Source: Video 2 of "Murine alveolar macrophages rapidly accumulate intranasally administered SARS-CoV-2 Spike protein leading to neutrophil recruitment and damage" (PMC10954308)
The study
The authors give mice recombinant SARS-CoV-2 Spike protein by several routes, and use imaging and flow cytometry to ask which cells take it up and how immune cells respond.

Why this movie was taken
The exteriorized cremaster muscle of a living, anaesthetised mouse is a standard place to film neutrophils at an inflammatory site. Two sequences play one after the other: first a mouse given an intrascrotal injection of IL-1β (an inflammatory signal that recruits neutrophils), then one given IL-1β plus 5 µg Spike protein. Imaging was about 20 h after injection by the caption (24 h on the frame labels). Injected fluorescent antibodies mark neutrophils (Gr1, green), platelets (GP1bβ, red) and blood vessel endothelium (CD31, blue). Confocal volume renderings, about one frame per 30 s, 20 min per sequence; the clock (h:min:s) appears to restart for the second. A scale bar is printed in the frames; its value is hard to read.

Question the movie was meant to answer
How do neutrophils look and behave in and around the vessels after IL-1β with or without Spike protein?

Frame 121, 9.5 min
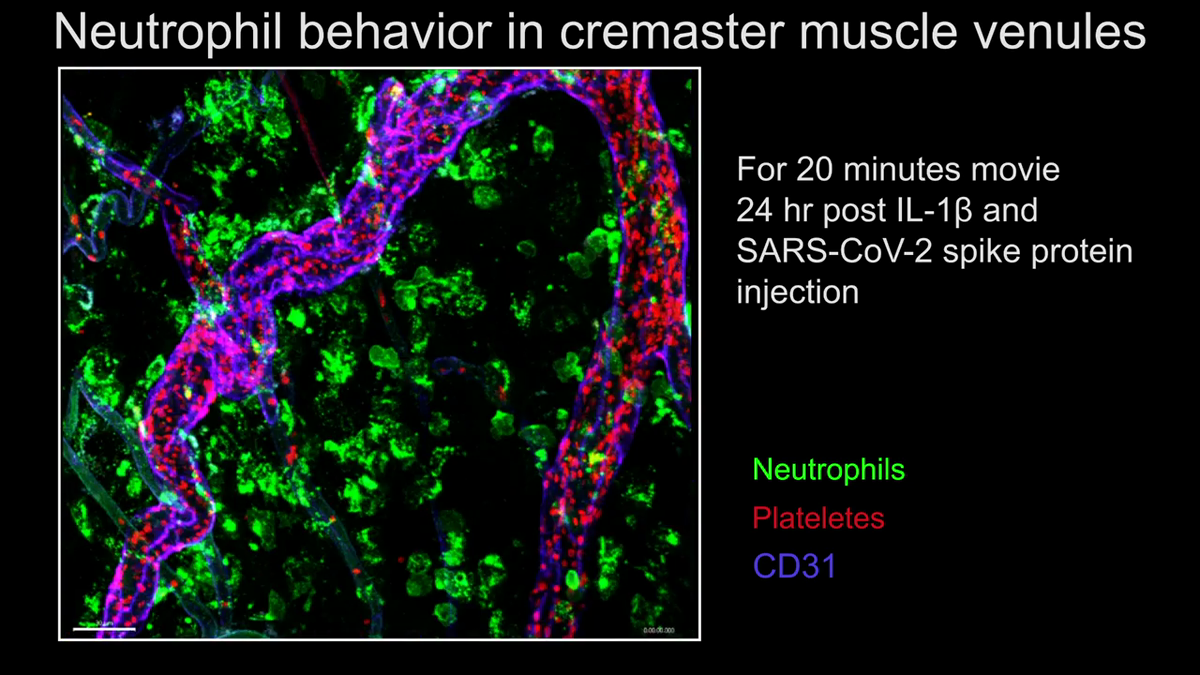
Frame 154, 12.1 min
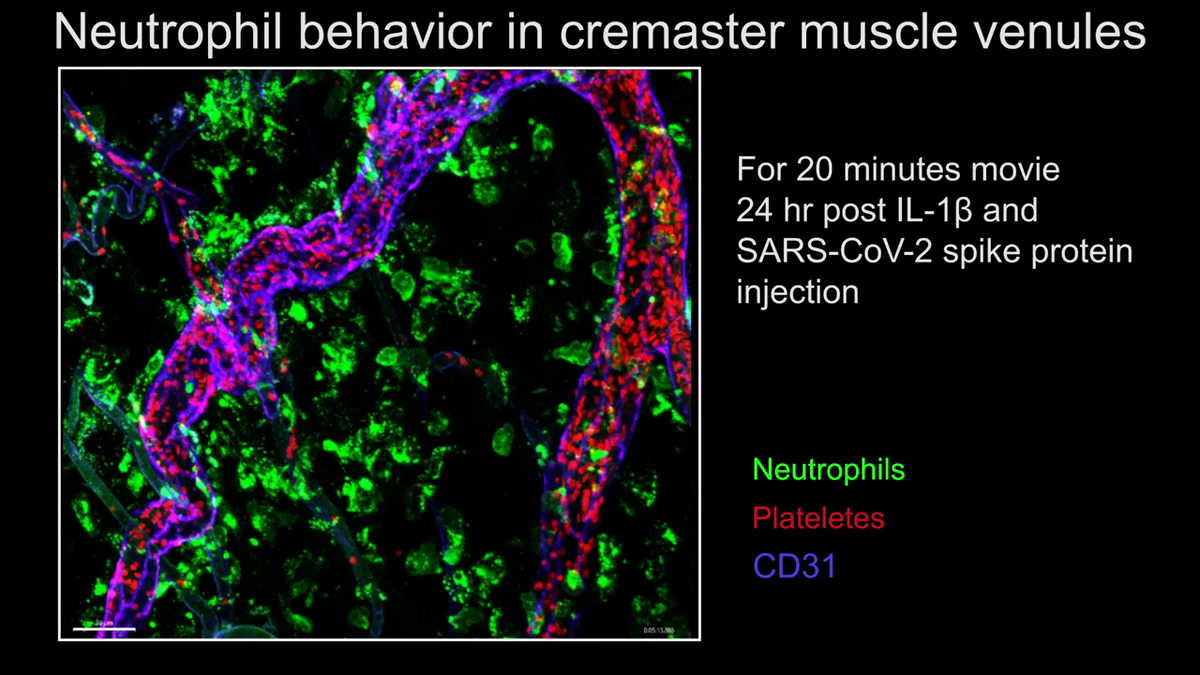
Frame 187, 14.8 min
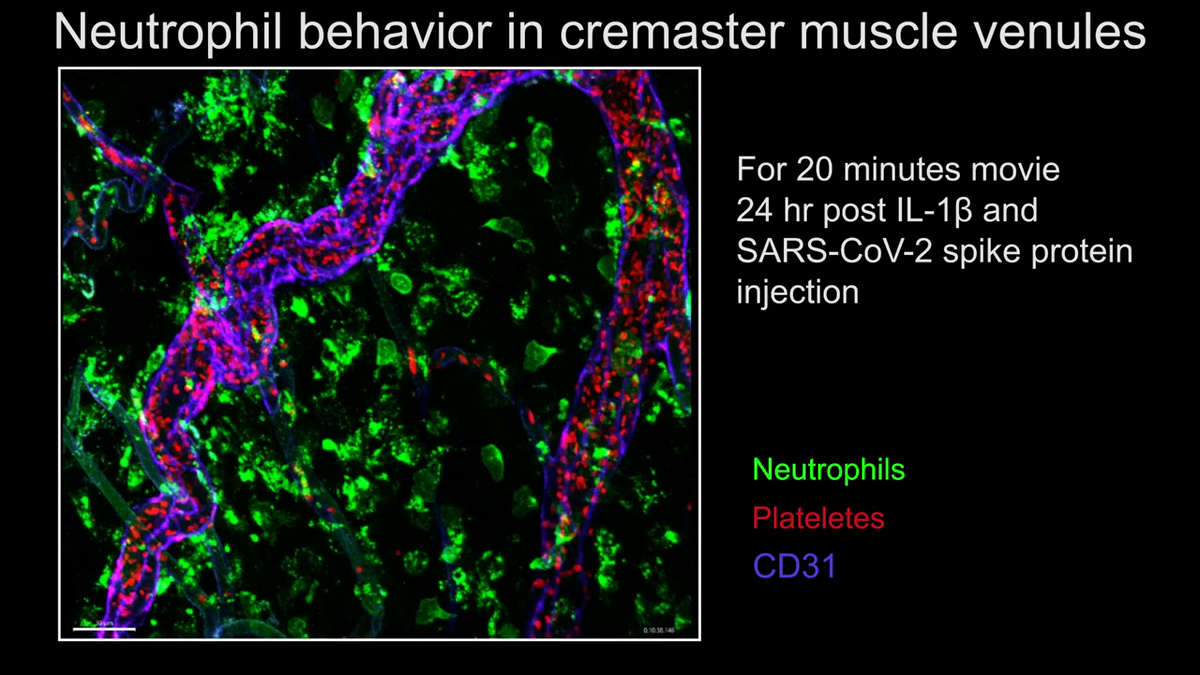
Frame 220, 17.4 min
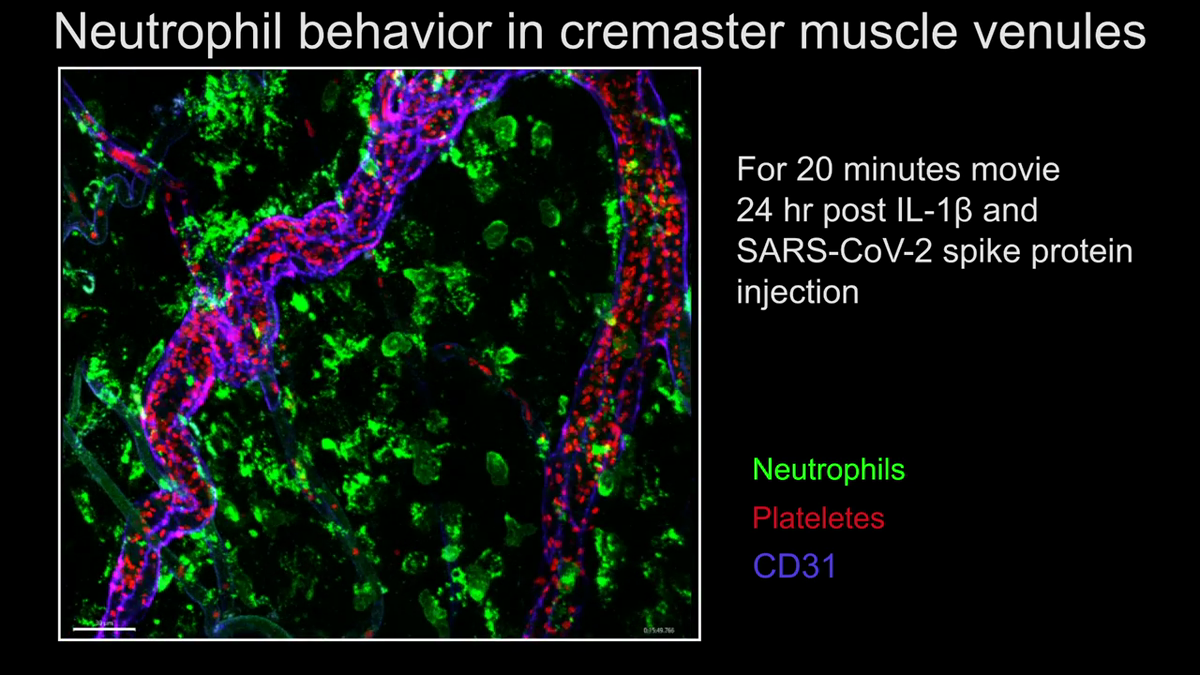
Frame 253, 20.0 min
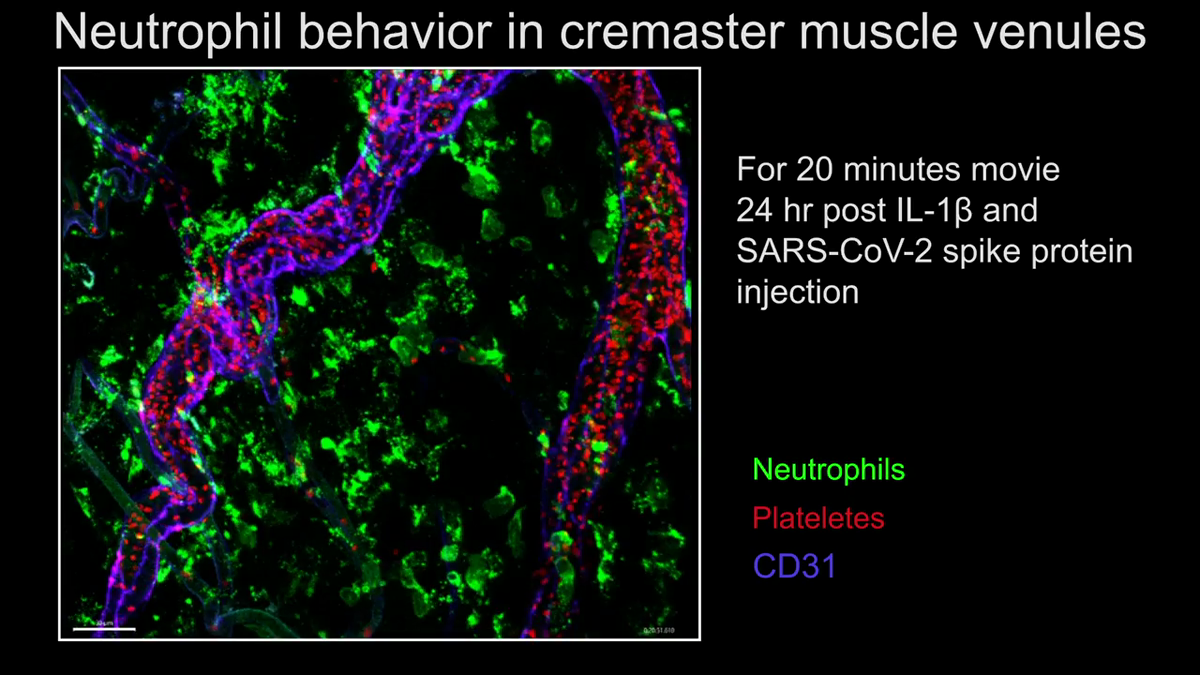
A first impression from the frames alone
Large granule-filled Gr1 outlines stay fixed while intact neutrophils crawl past. Frames: several rounded outlines, roughly twice the width of a motile neutrophil, are made of discrete Gr1-positive granules. They keep their position and pattern for the whole sequence, while smooth cells beside them move and change shape. No cell is clearly seen breaking up. Inference: these may be resident macrophages or other phagocytes storing Gr1-positive neutrophil material in vesicles. Neutrophils that died in place, by NET release or lysis, are the alternative. The rounded outline filled with separate granules favours vesicles in a larger cell, but there is no macrophage or DNA marker. If real, the Spike site would be dominated by clearance of earlier neutrophil death rather than by altered crawling.

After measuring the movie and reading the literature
Speckled, non-crawling neutrophil-stained rings after Spike protein injection
In one inflamed mouse muscle that also received Spike protein, eight round speckled outlines stained with a neutrophil antibody stayed where they were for 20 minutes while intact neutrophils crawled past; they are the same size as the crawling cells, and in most of them the speckles slowly rearrange.

What these outlines are cannot be tested in this movie: it has no macrophage, DNA or death label, and shows one mouse and one field per condition. The first reader proposed macrophages storing neutrophil material. Only the structures and their behaviour can be checked.

They are real. Eight of eight selected outlines moved just 1.3-5.6 um in 20 minutes, within the drift of nearby debris (2.6-9.7 um). An earlier tracker reported near-zero values, which I withdraw. Intact neutrophils crawl past them by eye, but only two smooth cells gave usable tracks with clear movement, about 8-11 um, and a third smooth cell was stationary too.

Two supporting details fail. The outlines are not twice as wide as neutrophils: 13.1 um (n=8) against 13.5 um (n=11 views). Nor is their pattern fixed: in six of eight, granules rearranged at least as fast as in the fastest-changing debris patch, over four images, and brightness does not account for it. Two of eight did not, and by 32 images outlines and debris had changed equally. Slow focus drift remains possible.

These corrections pull in opposite directions. Neutrophil size favours single neutrophils dying in place, although no complete break-up was filmed and the only candidate is weak because its intact control changed too. Moving granules favour a living cell with vesicles. Antibody went in 90 minutes before imaging, so remains sealed in vesicles many hours earlier should be unstained (inference). That weakens the idea that the site records old, already cleared death; recent death or recent uptake remains.

The stain adds doubt. Anti-Gr-1 can mark monocytes and macrophages, and the clone used was not found. Video 1, three hours after Spike without IL-1b, shows stationary elongated granular cells, part green and part pink. Six of the eight later outlines are almost purely green, against simple uptake of all three antibodies.

The source paper already calls this neutrophil fragmentation, plots fragments and immobile cells and counts Ly6G-positive granules in lung. Its separate IL-1b panel is crowded with smooth cells and shows few such outlines. It does not discuss clearance in cremaster. Macrophages engulfing neutrophils have been filmed in skin, and neutrophils containing neutrophil material described in lung. What is left as new is small: some fragments form neutrophil-sized outlines that do not crawl and whose granules move.

I favour dying neutrophils (about 50%) over vesicle-filled phagocytes (about 28%). A macrophage marker, a DNA dye and a Ly6G-specific antibody together would decide.

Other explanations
(1) Living phagocyte (macrophage, monocyte or neutrophil) holding Gr1-stained neutrophil material in vesicles: about 28%. For: 8 of 8 not crawling, 6 of 8 with moving granules; hollow rings and one vacuole-like ring, g8. Against: no marker; not larger than neutrophils; 2 of 8 do not rearrange faster than debris; the 90 min labelling window allows only recent uptake.
(2) Gr1-binding monocytes/macrophages, or phagocytes that took up injected antibody itself: about 17%. For: clone RB6-8C5 anti-Gr-1 also hits monocytes/macrophages, though the source's clone was not found; elongated granular cells of mixed colour at 3 h in Video 1 (RGB 67/90/63) and multicolour clusters in the IL-1b field. Against: 6 of 8 outlines are almost purely green (R 7-13, B 8-15); g6 and g9 carry some red (31 and 110), g9 over the platelet-filled venule.
(3) Rendering, threshold or focus effect: about 5%. Against: smooth and granular cells are side by side in the same frames.

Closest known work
PMC10954308 (source, opened): same movie, material named neutrophil fragments and counted; no clearance reading. Nearest other paper: PMC7660907 (opened), confocal intravital films of dermal resident macrophages engulfing neutrophils, including uninfected apoptotic ones, at 24 h; same process as proposed, but skin, Leishmania, and a macrophage label that is missing here. PMC1716176 (opened): in LPS lung almost 50% of neutrophils held phagosomes at 24 h, mainly neutrophil material; electron microscopy, so a neutrophil-sized phagocyte is possible. PMC11031483 (opened): putative Ly6G+ microparticles inside cremaster vessels. PMC4220669 (opened): anti-Ly6G/C is not neutrophil-specific. PMC10897202 (abstract only): EVs and NETs in cremaster and liver. Left as new: only that these fragments include neutrophil-sized, non-crawling outlines whose granules rearrange in 6 of 8.

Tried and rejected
First tracker: its near-zero displacements were too small and are withdrawn after re-tracking. Stable-pixel fractions before registration: dropped, drift. Whole-field blue registration left local motion, so the 37% v 12% contrast is approximate. Boxes g10 (invaded by a crawler) and g11 (on a vessel) dropped; g3 kept although it looks like a dim blob. Smooth tracks s4-s10 rejected. Brightness as the cause of faster granule change: tested, not supported. Shared antibody uptake by colour: not supported for 6 of 8. Smooth-to-speckled conversion: 1 candidate, not established.

